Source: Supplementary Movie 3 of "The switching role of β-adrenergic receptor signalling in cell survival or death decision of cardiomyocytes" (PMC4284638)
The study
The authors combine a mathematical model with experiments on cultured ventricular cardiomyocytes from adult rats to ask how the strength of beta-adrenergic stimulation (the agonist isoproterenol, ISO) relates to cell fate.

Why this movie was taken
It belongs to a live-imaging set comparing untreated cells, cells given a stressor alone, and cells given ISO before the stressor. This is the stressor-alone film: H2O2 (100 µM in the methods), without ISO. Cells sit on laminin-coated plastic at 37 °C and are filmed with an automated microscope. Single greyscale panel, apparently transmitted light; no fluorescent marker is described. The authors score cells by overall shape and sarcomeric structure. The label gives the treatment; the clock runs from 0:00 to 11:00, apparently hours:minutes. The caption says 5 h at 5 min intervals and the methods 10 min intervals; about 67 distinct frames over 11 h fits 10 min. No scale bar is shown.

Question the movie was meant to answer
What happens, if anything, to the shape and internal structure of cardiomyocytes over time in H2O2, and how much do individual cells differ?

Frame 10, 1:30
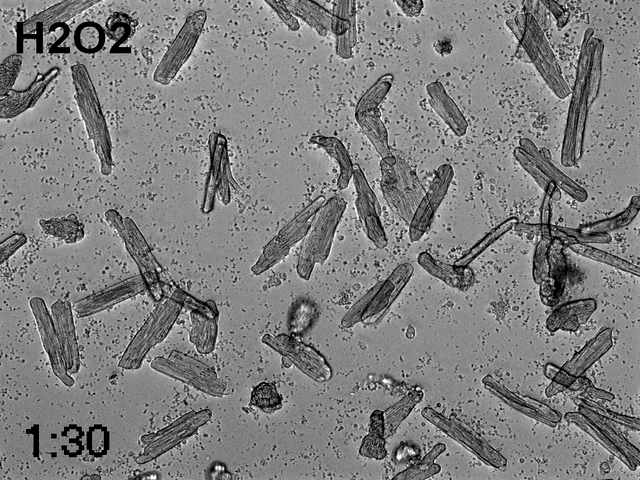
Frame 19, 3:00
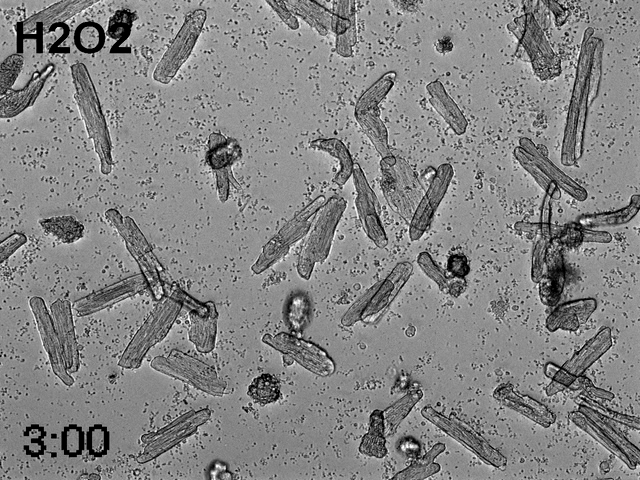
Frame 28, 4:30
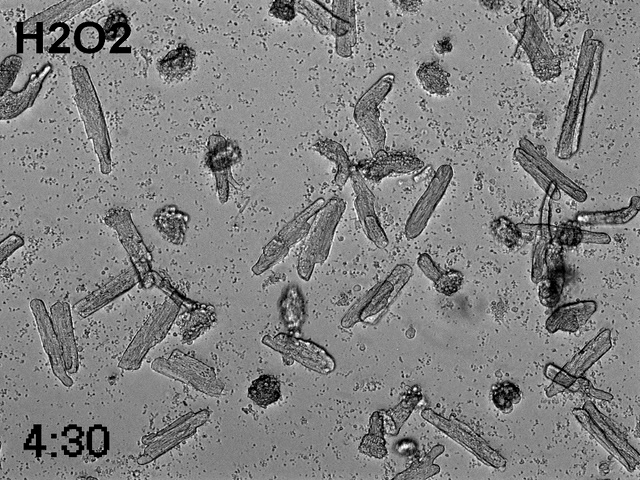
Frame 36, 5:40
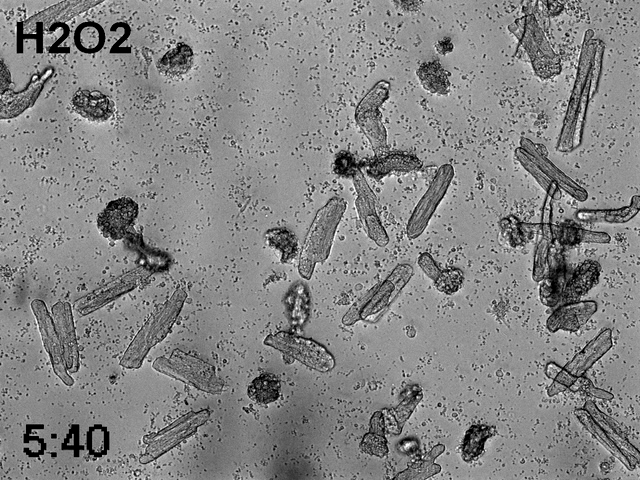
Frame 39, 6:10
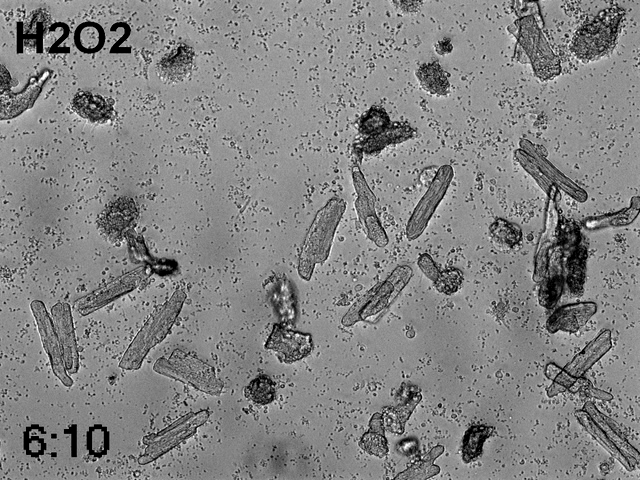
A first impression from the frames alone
A contraction boundary creeps along one cardiomyocyte for about five hours instead of collapsing it in 10 to 20 minutes. Seen: after its end crumples around 1:30, the far tip of the arm stays in place. The rough mass enlarges and moves step by step toward that tip (compare 1:50, 4:30, 6:00, 6:40 and 6:50), and only a granular ball is left by 7:10. The notes treated the arm as static until a late collapse, but the close-ups suggest slow consumption of the arm with a sharp border between the relaxed and contracted parts. Inference: a moving front of Ca2+ overload or ATP loss may be recruiting sarcomeres one after another. Alternatively, a local seal, an internal barrier or adhesion may hold the remainder back. If so, the threshold belongs to a stretch of cell rather than to the whole cell.

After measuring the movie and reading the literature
Half-collapsed heart cell shortens slowly, then balls up
One heart muscle cell, already crumpled at one end when filming began, kept its far tip nearly still while the crumpled end crept toward it for about five hours and then became a ball within about half an hour; one damaged cell in the untreated control film shortened in a similar slow way, while four other part-crumpled cells did not.

When a heart muscle cell dies in culture it usually goes from rod to ball quickly; the paper's own example collapses between frames 31 and 34. Does one cell in the H2O2 film do it slowly, by a boundary creeping along it?

The limits first. It is one cell. No Ca2+, ATP, sarcomere or adhesion signal exists, so cause and mechanism are untested. Of six part-crumpled rods examined across the films, two creep and four stay still or move in steps.

The first reader joined two cells. At 0:00 a rod with an already rough, rounded end is touched by a second, longer rod. The second rod is the one that tilts at 1:30 and is a ball in the next frame; it has gone by frame 27. The creeping cell was half-collapsed when filming began, so H2O2 cannot be shown to have started it.

The slow shortening is real. From 1:40 to 6:30 the neck between arm and mass moves 14.25 px toward a tip that shifts by about 1 px. No frame moves it more than 1.5 px, and a line fits much better than a step. But the rate falls to about a third after frame 28, and the last arm is lost in about 30 min. Slow consumption and late collapse are both partly right.

Shortening is concentrated next to the mass in frames 11-23 and 23-33, but not measurably in frames 33-41, where every move is near the tracker's wander of about 2 px. The transition spans about 20 px, so a sharp mechanical border is not demonstrated.

An untreated control cell with a small knob at 0:00 also shortens over hours. Patches nearest its knob had done 44% of their eventual movement by frame 44; those farther along 25%, 7% and 0%. Uniform shortening would give equal shares (calculated; kymograph). In that one cell stretches are drawn in one after another, without H2O2.

The likeliest account is contracture at a damaged end extending slowly into the rest. That the mass is hypercontracted sarcomeres is inference. Peeling from laminin predicts the same movements and remains open.

The paper scores rod or not rod. Figure 4, the captions and keyword searches of the supplement do not mention this. Hypercontracture is well known; the nearest paper opened, a review, calls wavefront spread through reperfused tissue unknown. Other papers opened describe whole-cell rounding. I found no hours-long creep within one cell in print, but the search was small. With one treated and one control cell, it is a modest lead.

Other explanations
1. Peeling from laminin: an already contracted end pulls in the arm as the adhesion line retreats (about 25%). It predicts a fixed tip and the same ordered movement, so the measurements do not separate it from the leading account. No adhesion marker; untested.

2. Uniform slow shortening of the whole arm from a fixed tip (about 12%). Against: unequal strain in two intervals, unequal shares in the control cell. For: the third interval is evenly strained within noise, so not fully excluded.

3. Two cells sliding over each other (about 5% for the creeping cell itself). It explains part of the first reading, where a neighbour was merged with this cell. Against the rest: the neighbour is gone by frame 27 and shortening continues to one ball.

4. Drift, focus or repeated frames (about 3%). Against: registered frames, nearly fixed tip, duplicates removed.

Rejected for 1:40-6:30: one abrupt collapse. It is right for the last 30 min. A Ca2+ or ATP front, a local seal and an internal barrier are sub-versions of the leading account that this film cannot tell apart.

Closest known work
NEAREST OPENED: PMC12325465 (by keyword), review of cardiomyocyte hypercontracture. Same: isolated adult myocytes shorten irreversibly, by Ca2+-overload or rigor; it calls it unknown whether hypercontracture and contraction bands progress through reperfused myocardium in a wavefront. Differs: tissue scale; the passages read describe no slow boundary within one cell. What is left as new: hours-long one-ended shortening within a single cell, in 2 cells.

PMC10253216 (by keyword): rat cardiomyocytes with cobra cardiotoxins; Ca2+ rises and the cell shortens 2-3-fold to a near-sphere. Same endpoint; differs in being whole-cell, counted after 30 min.

PMC13705572 (by keyword): viper phospholipase; long lag then hypercontracture, timing varying more than two-fold. Same: cell-to-cell delay. Differs: no part-cell state in the passages read.

PMC9463647 (not opened, abstract opening): slow contraction of mouse cardiomyocytes under high pressure. Differs: stimulus.

PMC7771078 (not opened, abstract opening): laser injury of one cell and Ca2+ in connected cells. Differs: spread between cells.

Seven searches of titles and abstracts cannot establish absence.

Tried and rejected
Automatic edge-finding for the far end of the mass in frames 1-10: unreliable because the neighbour overlaps. Width map along the axis: uninformative. The tracker started at 20 px jumped late (17.75 at frame 35, 14.75 at 36, 21.25 at 42); replaced by two-dimensional patches per interval, whose correlations in the mass fall to 0.55 in frames 23-33. The intact-rod null axis ran off the rod's centre line, so its wander is a cautious noise estimate. Control upper-arm patches before frame 38 fall to a correlation of 0.28 because a second cell collapsed there; not used.

Counts against: ionomycin cell at the top edge crumples at one end and is static in frames 35-129; ball-and-rod pair in 10 nM ISO + H2O2, possibly two cells, static to frame 58 then collapsed by 61; short cell with a thick end in the same film, nearly static from frame 16; control cell at lower left with a step between frames 40 and 44. Not counted: a rod in this film that shortens over about 8:00-8:40, and overlapping cells at upper left.

